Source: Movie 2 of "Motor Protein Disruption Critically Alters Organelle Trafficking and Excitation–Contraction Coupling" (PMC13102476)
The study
The authors use RNAi to knock down kinesin motor proteins in Drosophila motor neurons and test what this does to neuropeptide transport in axons, and to neuromuscular junctions, muscle force and crawling.

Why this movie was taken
It illustrates the tracking method. Motor neurons of dissected wandering third-instar larvae express the GFP-tagged neuropeptide Dilp2 (OK6-Gal4>UAS-dilp2-GFP), which labels dense core vesicles (DCVs), and are filmed live in a segmental nerve branch through a 60x water objective. This file is a postprocessed version, shown in greyscale on black: ilastik software was used to isolate individual DCVs and follow their position from frame to frame. The caption does not state the genotype; the text cites the movie for the control without kinesin RNAi. The green outline and line in the first frame are not explained. Single panel. Imaging was at 4 Hz (confocal) or 10 Hz (widefield fluorescence); which applies here, the playback speed, the scale and which end is nearer the cell bodies are not given. About half of the 600 frames are repeats.

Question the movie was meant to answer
Do the labelled DCVs move along the axons, and if so, in which directions and how?

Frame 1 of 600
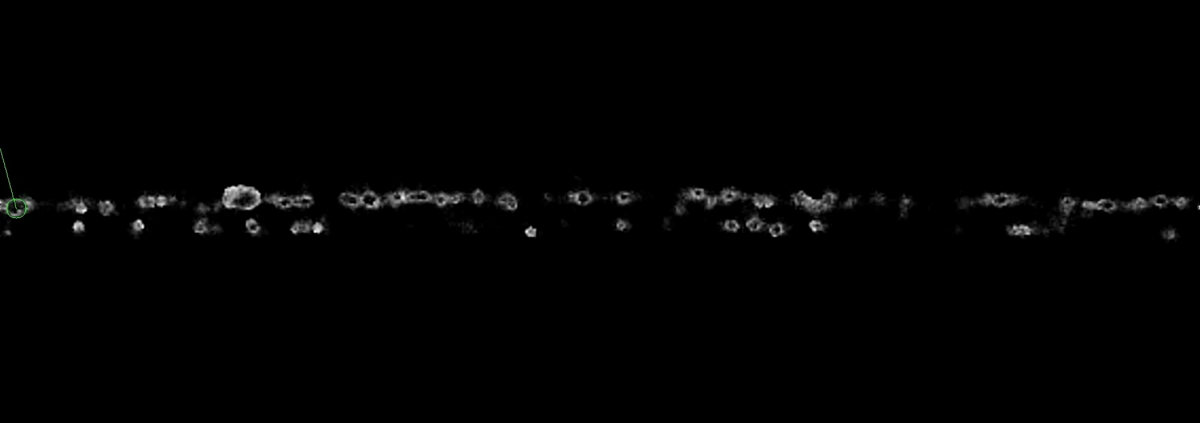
Motor neurons package the neuropeptide Dilp2-GFP into dense core vesicles (DCVs) at the Golgi in their cell bodies, and here those vesicles occupy a stretch of axon on the way to the larval muscles. In other work, fly motor axons have microtubules with their plus ends pointing toward the terminals, so kinesins (chiefly the kinesin-3 Unc-104, with kinesin-1 also implicated) carry DCVs outward and dynein brings them back. Vesicles can also pause or reverse, and many circulate between axon and terminal before boutons capture them. The study removes individual kinesins, and this movie, probably the control, tests how DCVs behave with those motors present.

At this moment the axons are well stocked: dozens of discrete puncta form two roughly parallel rows, probably two axons or bundles within the nerve, with the upper row more crowded. The vesicles are unevenly spaced, some nearly touching and others separated by gaps. One much larger, brighter body in the upper row may be a cluster of stalled DCVs or a larger peptide-containing organelle. The hollow look of many puncta probably comes from the ilastik processing, since a DCV is smaller than the resolution limit. A single frame cannot separate moving from paused vesicles, and outward cannot yet be told from inward.

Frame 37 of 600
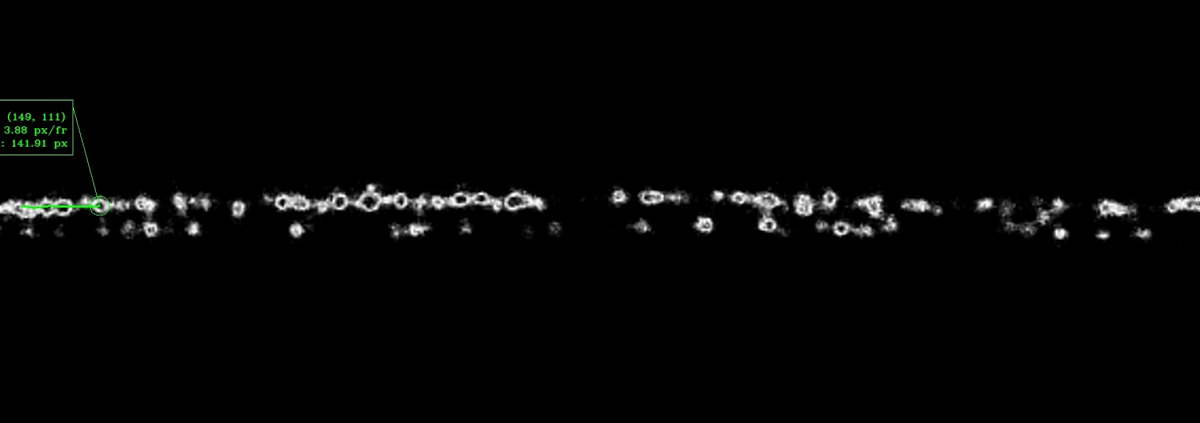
Single DCVs are being carried along the axons, which the first frame could not show. The tracked vesicle follows the upper row on an almost straight path, hesitating at first, then running with uneven steps and no clear reversal. Directed runs like this point to motor transport along microtubules rather than diffusion. The overlay's distance and speed are in pixels, so they give no physical velocity here.

Other DCVs behave differently within the same stretch. A pair in each row advances in the tracked vesicle's direction, while several DCVs, in both rows, stay nearly in place as neighbours change around them. Those are probably paused or tethered while motors carry others past. In the lower row, one DCV leaves a crowded, stationary site and backs steadily the opposite way for most of the interval, more slowly than the tracked vesicle. Traffic is therefore already bidirectional, with most runs in the tracked vesicle's direction. Which direction is outward remains unknown, so neither flow can yet be given to kinesin or dynein.

The large bright body is gone within a few frames, so it was probably overlapping DCVs or a processing artefact, not a stalled cluster.

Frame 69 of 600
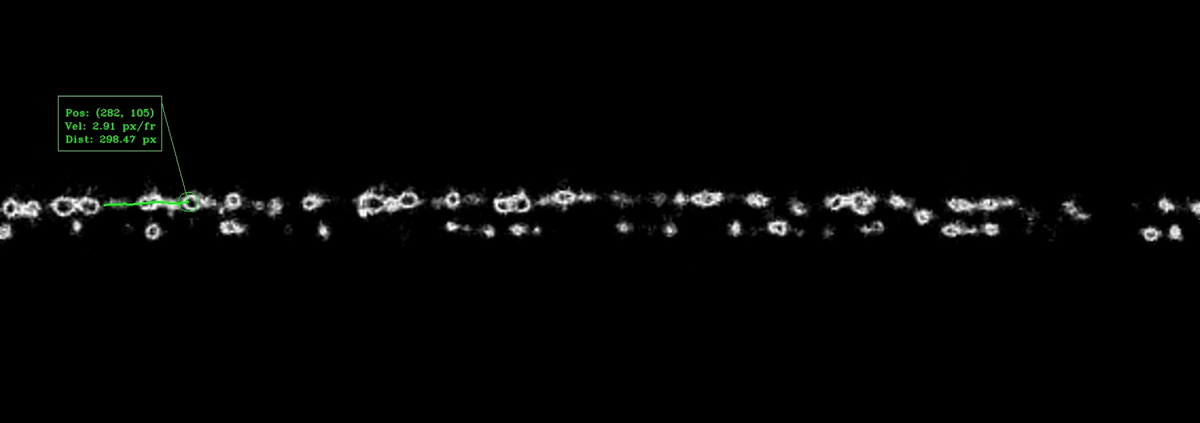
Motors keep carrying the tracked DCV the same way, in uneven bursts: it runs, slows, then runs again, and has slowed once more by now. The tracker's path is somewhat longer than the vesicle's net advance, so the run includes small wobbles or brief backsteps, but no sustained reversal.

In the lower row, two neighbouring DCVs advance together at a nearly constant spacing and at a speed similar to the tracked vesicle's average. That suggests similar motor activity in both rows. Elsewhere in that row one DCV creeps, then speeds up, and another sits still for most of the interval before apparently setting off. Such switching probably reflects motors engaging or a tether releasing, although a swapped identity could mimic the second case. Other vesicles hardly move while their neighbours travel, so the runs are not the whole nerve drifting.

Transport the opposite way is clear in both rows. An upper-row DCV ahead of the tracked one runs steadily back toward it, passing oncoming vesicles. In the lower row, the DCV that was already backing up slows and comes to rest.

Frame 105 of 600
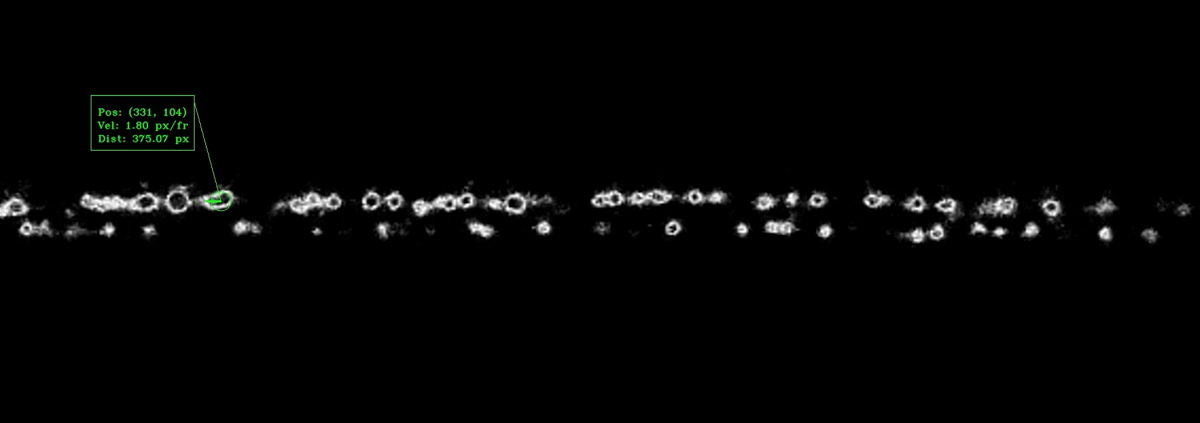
The tracked DCV switches from transport to pausing. It finishes its run early in the interval, then stays almost in place for about half of it, and only toward the end edges forward again. During the pause its measured path still lengthens although it gains almost no ground, so it jitters back and forth. This could be a loose tether, brief opposing motor steps or localisation noise from touching neighbours.

The pause is local to this vesicle. In the lower row, one DCV makes a steady run in the original direction, another creeps, and a third barely moves throughout. Motors are therefore still active nearby, and pausing is probably decided vesicle by vesicle.

Near the sparse far end of that row, an advancing signal splits: one part carries on out of view while the other turns back to about where it started, then stops. Two overlapping DCVs that separate would explain this, with one of them reversing, as expected if kinesin and dynein can act on one vesicle. Nearer the middle, another lower-row DCV runs backward for several times its own width against oncoming traffic. Which direction is outward is still unknown.

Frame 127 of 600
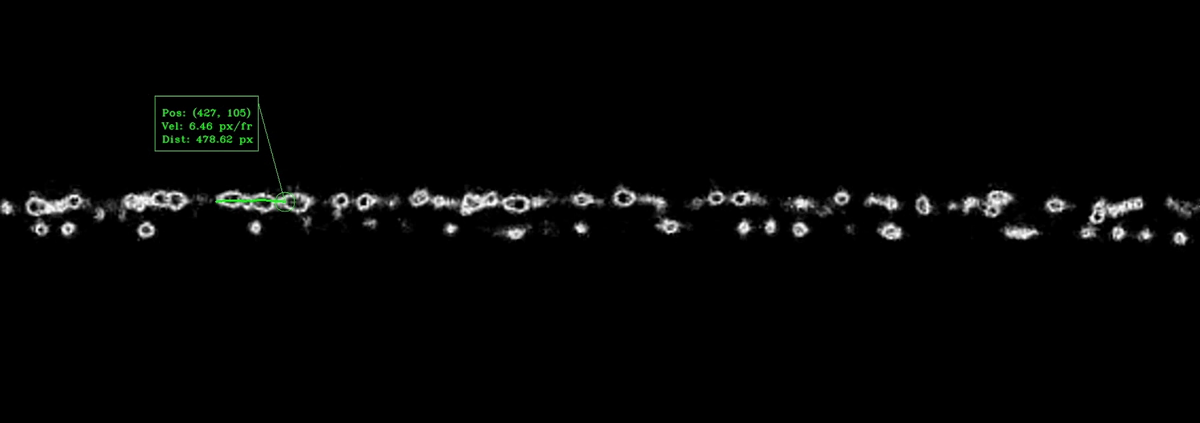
Motors have re-engaged the tracked DCV, so its pause was temporary: from the front of a crowded group it resumes the original direction, fast at first, slower mid-interval, then faster again. Its measured path is now only slightly longer than its net gain, which means the jitter of the pause has largely given way to directed transport. The slowing could reflect fewer engaged motors or brief drag from an opposing motor. It ends almost touching a nearly stationary DCV, where the tracker could confuse the two.

In the lower row, one DCV runs steadily at about the same average speed, and another near the far end also advances. A third creeps up to a stationary vesicle until the two can no longer be told apart. Elsewhere, DCVs in both rows hold position throughout, again pointing to vesicle-by-vesicle control. The DCV that was running backward in that row keeps going the opposite way and slows toward the end, so reverse transport is sustained rather than a brief backstep. The direction of the cell bodies is still unknown.

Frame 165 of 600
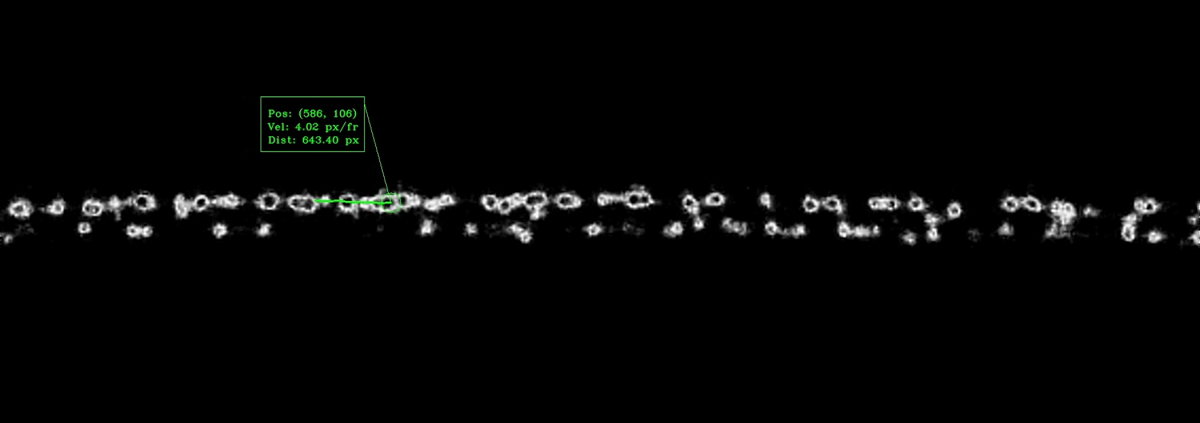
Motors carry the tracked DCV through the whole interval in the original direction without a sustained pause. It slows after the start, accelerates later, then slows again. Its path is only slightly longer than its net gain, so transport remains strongly directed. It moves beyond the spot where it almost touched a neighbour, so that contact did not block it for long, although crowding still allows an identity swap. A second DCV appears to follow closely behind.

In the lower row, one DCV travels steadily the same way but more slowly, while a neighbour ahead of it and a pair farther along barely move. Toward the far end, another runs, decelerates and then appears to stall for the second half. Signal accumulates between the rows around it, perhaps a local crowding or crossing point, or processing merging nearby vesicles. Disengaged motors or tethering could explain the stall.

Ahead of the tracked vesicle, a lower-row DCV that had been holding still sets off the opposite way and runs at about the tracked vesicle's own average speed, crossing several vesicles coming toward it. Fast reverse transport therefore operates alongside the forward runs, and a pause can end in motion away from the main flow.

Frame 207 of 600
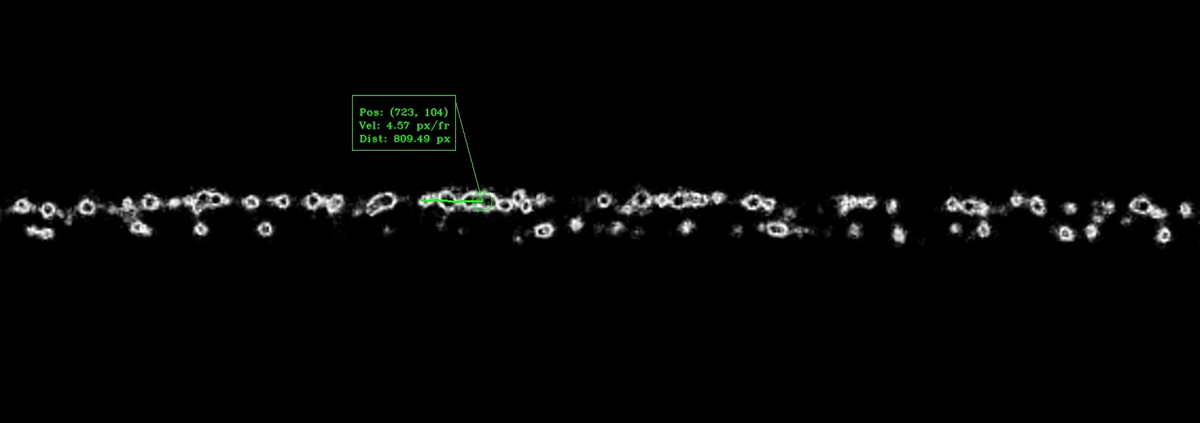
Motors carry the tracked DCV through another run, slow and run cycle in the original direction. A fast start gives way to a near pause, when its measured path is about twice its net gain, then it settles into a steadier run. This resembles its earlier pause but is shorter, and there is still no sustained reversal.

A DCV just ahead also appears to slow at about the same time and then move off at a similar pace. If identities have held in this crowded row, the two may have met the same local obstacle or shared a microtubule track. That slightly weakens my view that pausing is decided purely vesicle by vesicle, though coincidence is possible.

In the lower row, one DCV stays fixed while another creeps up until the two merge optically, and behind them a third advances slowly. Farther along, a DCV holds still for most of the interval, then sets off, consistent with motor engagement or untethering. Reverse transport continues more slowly: well ahead of the tracked vesicle, an upper-row DCV backs up during the second half, and a signal near the far end of the lower row also works its way back.

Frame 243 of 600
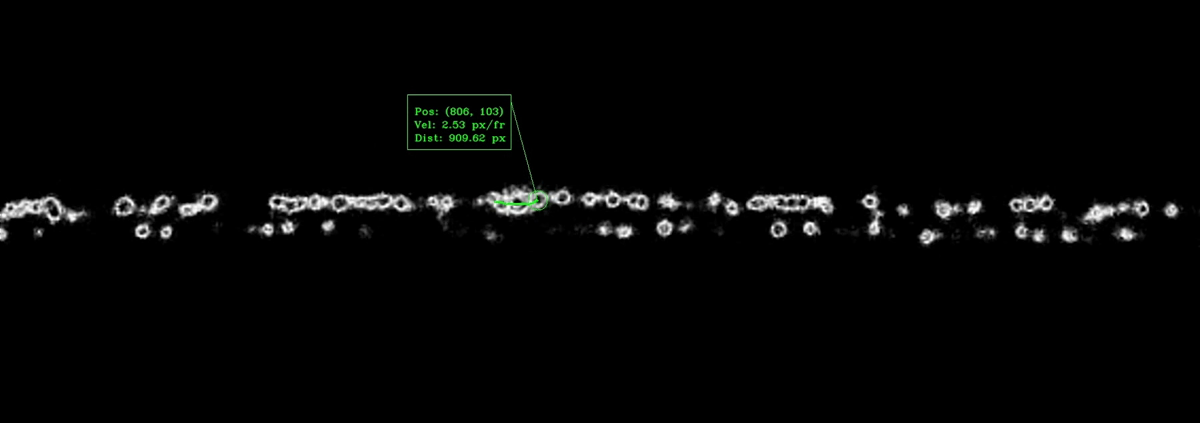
Motors carry the tracked DCV steadily in the original direction for most of the interval, then it nearly stops. In the last part its measured path grows about six times more than its net position, the same jitter as in its earlier pauses. Just before stopping it shifts sideways within a tight group that has advanced with it. This could be a switch between neighbouring microtubules, but the tracker may equally have hopped to an overlapping vesicle. It stops close behind a signal that seems to stay in place, which fits a local obstacle or shared crowded track without proving one.

In the lower row, one DCV runs, then slows, while another behind it only creeps. Ahead, a DCV holds still through most of the interval as others move beyond it. From a site where vesicles have long been parked, one DCV departs backward and runs the opposite way for almost the whole interval, covering more ground than the tracked vesicle does. An upper-row DCV near the far end also runs back. In the upper row, DCVs behind the tracked one bunch into an almost continuous chain, and the large outlines there are probably vesicles merging optically.

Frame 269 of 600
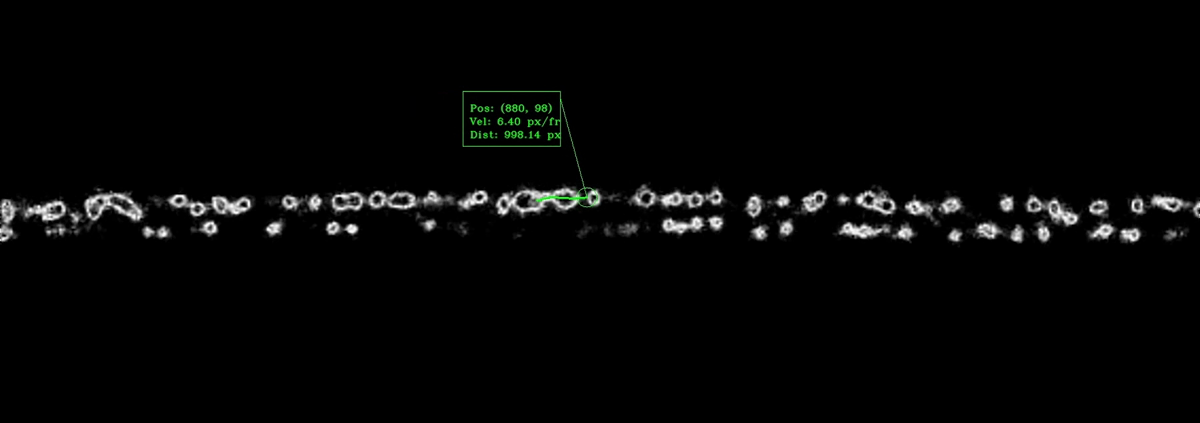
Motors free the tracked DCV from its near stop. It creeps and jitters for about the first two-thirds of the interval, with a measured path well above its net gain. It then accelerates sharply, covering more than half its advance in the last third along an almost straight path. It leaves the front of its cluster while the vesicles behind lag, so it was probably released individually by motor re-engagement or loss of a tether. The tracker could instead have hopped to a faster vesicle in that crowd.

The lower row shows the opposite sequence: two DCVs advance, then stall one behind the other for the second half. Nearby, one holds still throughout while another travels steadily, so axonal transport as a whole has not stopped. The chain behind the tracked vesicle partly separates into shorter groups as it advances, supporting optical overlap of individual DCVs rather than a fixed aggregate. Farther back in the upper row, a DCV leaves a cluster and runs backward across a gap in the second half, so reverse movement is visible whenever crowding lets single vesicles be followed.

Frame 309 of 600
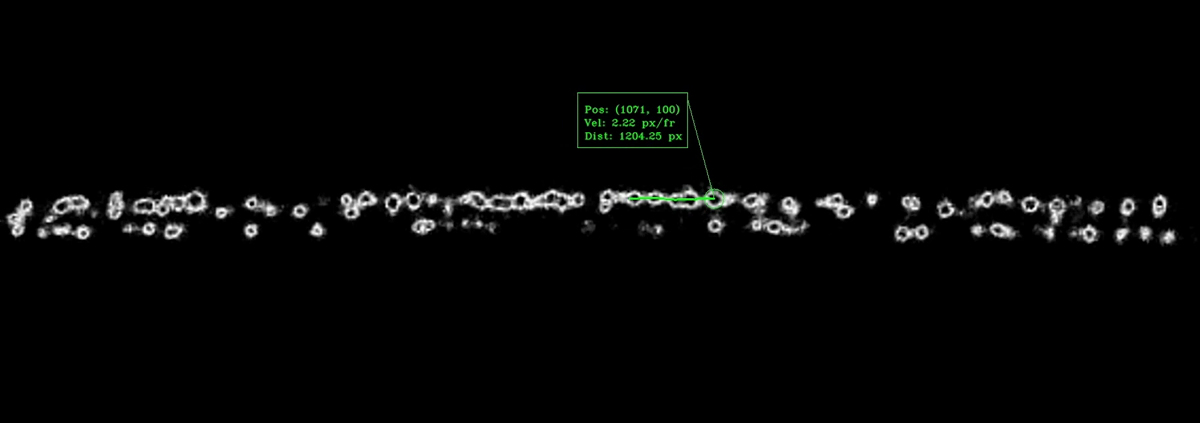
Motors carry the tracked DCV through another run and slowdown, still in the original direction. It moves fast along a nearly straight path for the first half, then slows sharply as it closes on DCVs just ahead that had barely advanced. During the near-pause its path is about twice its net gain, and it then moves off again at a moderate pace. Behind it the upper row compacts into an almost continuous chain, then a gap opens as its group pulls ahead. This queue-like pattern strengthens the case for local crowding or a shared track slowing vesicles, though motor detachment could look the same.

In the lower row, two neighbouring DCVs hold position throughout while a pair ahead travels steadily until the two merge optically. Between them, one DCV slows to a stall while another waits and then accelerates away, so pausing there still looks individual. Ahead of the tracked vesicle, an upper-row DCV runs backward through a sparse region in the second half, toward the oncoming group. The brief overall dimming is probably imaging or processing, not loss of peptide.

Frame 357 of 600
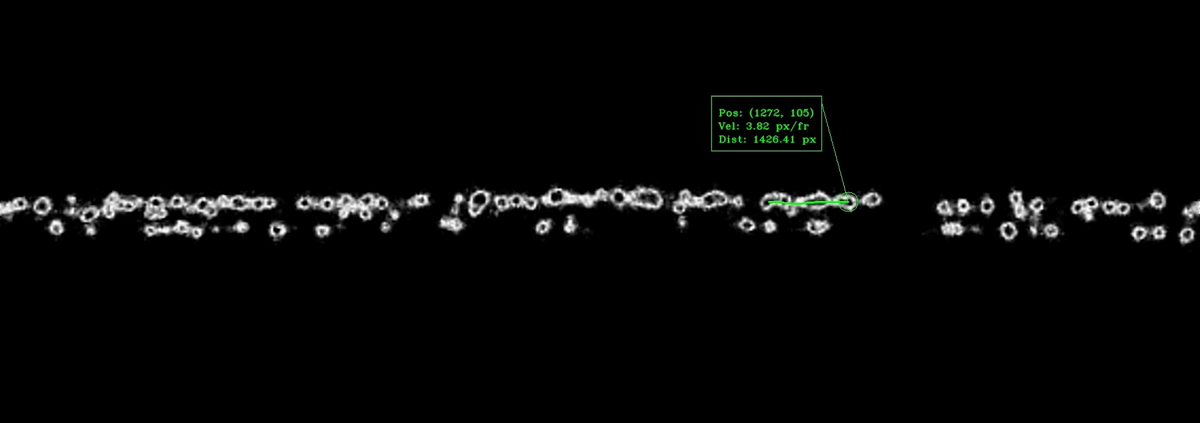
Motors carry the tracked DCV through another run in the original direction, slow at first, fast through the middle, then slower in the last part. Its path is only about a tenth longer than its net gain, so transport is directed. Mid-run it closes on a DCV just ahead until they touch, and the tracker may have hopped to that leader. The final slowing comes as this group nears a DCV that has barely moved for most of the interval, another case that fits local crowding, though motor detachment remains possible.

In the lower row, one DCV leaves a cluster and runs steadily at about the tracked vesicle's pace. Behind it, another holds position for most of the interval, then sets off, probably as motors engage or a tether releases. A nearly stationary signal bridges the rows while the tracked vesicle passes; it could be a paused DCV lying between them or vesicles merged by processing.

This interval also holds a long, clear run the opposite way. Well behind the tracked vesicle, a lower-row DCV separates from a pair and travels backward at a steady pace slightly faster than the tracked vesicle's average, passing a stationary DCV without stopping. A parked vesicle therefore need not block the axon.

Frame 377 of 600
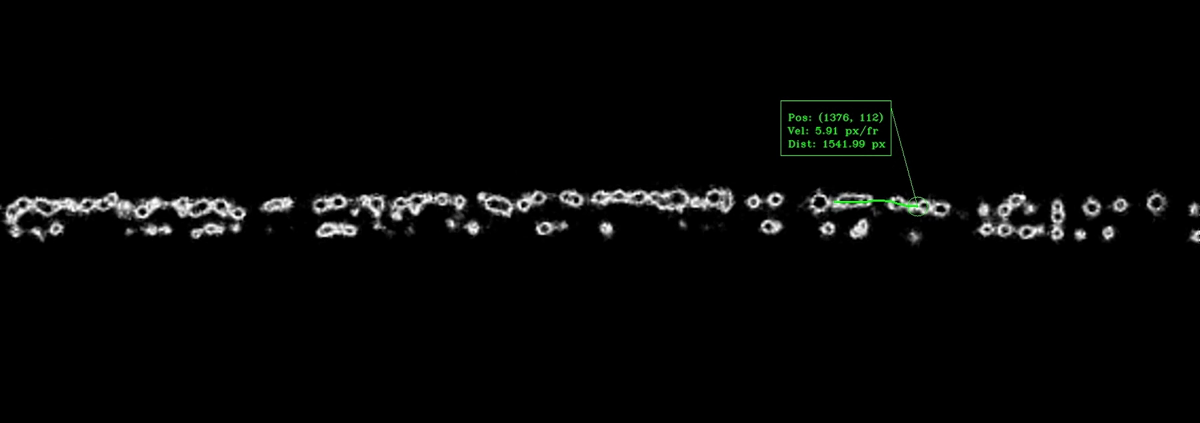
Motors bring the tracked DCV out of its slowdown and back into a steady run in the original direction. It gains little at first, then covers ground at a nearly constant pace, with a path about a tenth longer than its net gain. It speeds up while the nearest stationary DCV is still ahead and approaches that vesicle with only slight slowing. This weakens my suggestion that crowding caused the preceding slowdown; changes in motor engagement now seem at least as likely. Its late sideways shift brings it in line with DCVs ahead, so it probably follows a bend in the track.

In the lower row, one DCV waits until another closes on it, then both advance and slow, though identities could swap during their contact. Farther along, a merged pair separates as one DCV advances and the other barely moves, while a DCV behind them runs and then stalls. Others hold position throughout, so local tethering or motor state still varies between vesicles. The DCV running backward in that row appears to continue the opposite way, now slower and through denser traffic where its identity is less certain.

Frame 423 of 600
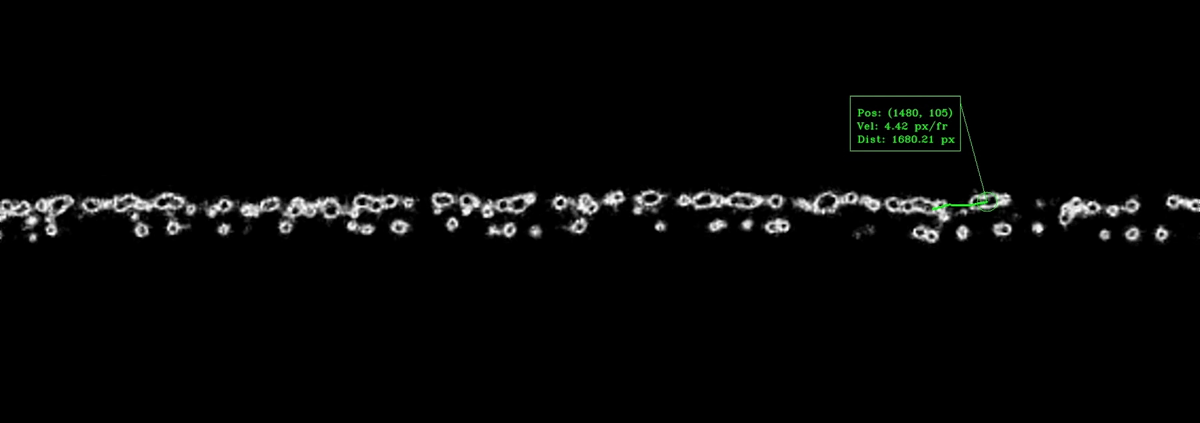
Motors lose, then regain, their drive on the tracked DCV. Its run ends early in the interval, and until about two-thirds of the way through it jitters, with a measured path about 2.4 times its net gain. It then departs in the original direction on a nearly straight path and makes over half its advance in the last third. A neighbour just ahead also slows and later moves off, while DCVs behind close up into a chain until a gap opens as the leaders leave. This again fits a shared track or local obstacle, although separate motor detachments and identity swaps remain possible.

In the lower row, one DCV picks up speed below the paused vesicle, so the stall does not extend to that row. Farther behind, one DCV creeps and another barely moves for most of the interval. Ahead, signal linking the rows breaks into separate puncta, supporting temporary optical overlap, though vesicles crossing between tracks could also contribute. Transport the opposite way persists: just ahead of the paused vesicle, a lower-row DCV backs up slowly, and far behind, a reverse-moving DCV seems to pass a stationary one and continue.

